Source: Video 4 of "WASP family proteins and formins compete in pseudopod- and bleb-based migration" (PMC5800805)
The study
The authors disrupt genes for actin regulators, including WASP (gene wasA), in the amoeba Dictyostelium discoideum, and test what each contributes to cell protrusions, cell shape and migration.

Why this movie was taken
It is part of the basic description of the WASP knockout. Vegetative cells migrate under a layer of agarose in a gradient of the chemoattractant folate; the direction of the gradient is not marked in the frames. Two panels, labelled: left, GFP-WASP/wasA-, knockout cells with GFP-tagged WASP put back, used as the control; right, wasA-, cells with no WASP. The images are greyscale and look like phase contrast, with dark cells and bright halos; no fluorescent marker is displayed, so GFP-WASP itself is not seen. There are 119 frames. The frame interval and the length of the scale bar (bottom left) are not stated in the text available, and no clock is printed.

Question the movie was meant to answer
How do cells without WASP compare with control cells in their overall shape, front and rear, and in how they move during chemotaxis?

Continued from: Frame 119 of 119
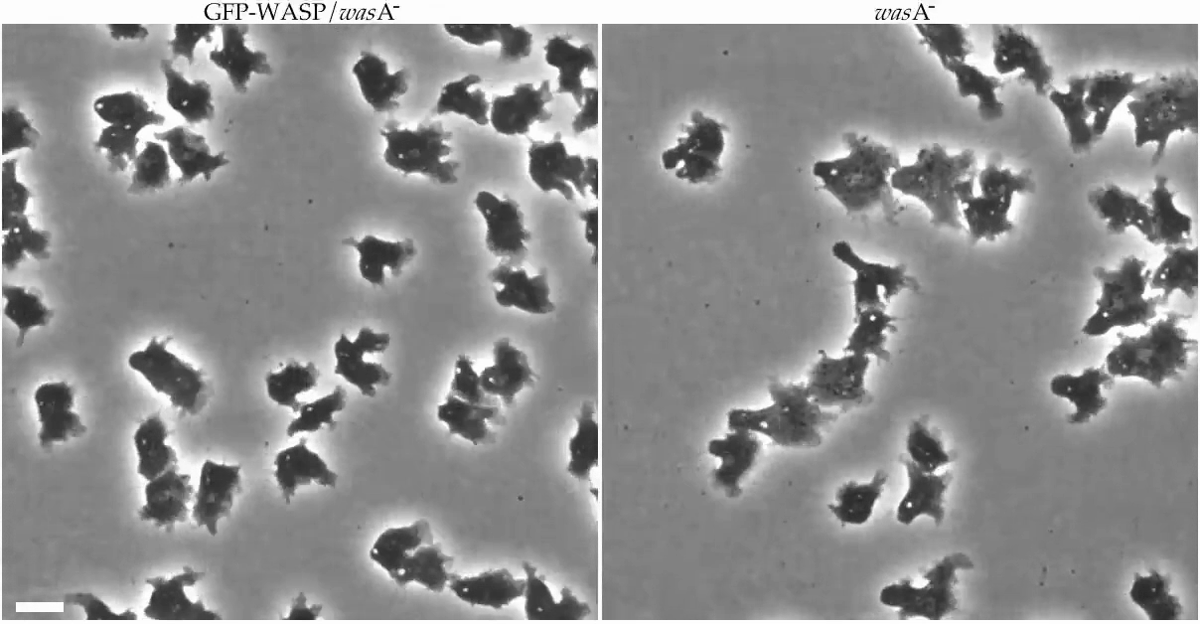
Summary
These amoebae crawl under agarose by extending competing actin-filled pseudopods while contraction, detachment and membrane recovery clear the rear. Real time is unknown and frames are unevenly spaced (every third step holds about twice the change), so tail lifetimes in frames are approximate. Both strains started mostly crowded on one side (frame 1), and by frame 16 both were advancing into the open area, probably toward folate. Controls repeatedly split, reoriented and withdrew pseudopods (frames 23-46), and their tails often disappeared within one to three frames. WASP-null cells also made ragged, forked fronts, but one carried a stalk from frame 1 until it had largely left the field around frames 37-42. Other knockout tails were cleared late: a thread let go at about frame 70, a blunt stalk was drawn in by frame 88, and a large cell kept a narrow rear from about frame 52 to frame 90. Some knockouts retracted as fast as controls, and some controls held tails for several frames, one as a thread fixed at a single point until about frame 103. At frame 119 one knockout still trailed a knob on a narrow neck.

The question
The movie answers much of it. WASP-null cells make broad, ragged fronts, choose among pseudopods and move on similarly straight courses, but more slowly: tracked separate cells cover about 22% less path per unit time than controls, and make about a quarter less net progress. A later study likewise measured 5.0 against 6.9 µm/min for knockout and rescued cells (PMC6926487). The visible difference is at the rear: smooth, club-like or stalked ends recur and can outlast several rounds of front remodelling (frames 1-37, 52-90, 119). Controls more often have short, irregular rears that clear promptly, although they also form tails (frames 46, 97-108). Overlap is large, and several long outlines were aligned cells (frames 46-52, 59, 92-102). Tail lifetime still needs scoring cell by cell, and the gradient is unmarked. The movie does not identify the cause.

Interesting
1. A knockout stalk sprouted side projections and then a ruffled edge (frames 34-42). WASP may help keep protrusive signalling away from the rear. One cell here is weak evidence, but other work found active Rac and SCAR/WAVE gathered in enlarged knockout rears (PMC6926487). Image an active-Rac reporter with SCAR and F-actin, and ask whether Rac patches predict which rears protrude or stick.

2. Several tails stayed nearly fixed, then gave way (the knockout thread near frame 70; the control thread near frame 104). This suggests stick-slip release, with adhesion resisting until tension wins. I am fairly sure of the fixed tips but less of the suddenness, since some releases fall on the longer frame steps. Combine faster imaging and traction-force microscopy with a myosin II marker, vary adhesion to the substrate, and follow clathrin at the rear to test membrane uptake.

3. Knockouts lined up end to end (frames 37, 46, 92, 119), and some controls did too. Cells may follow leaders through contact or local cues, or simply crowd together; a blocked front may also stretch the cell behind. Confidence is low for any WASP effect. Label membranes, lower the density, and compare chain lifetimes with and without folate.

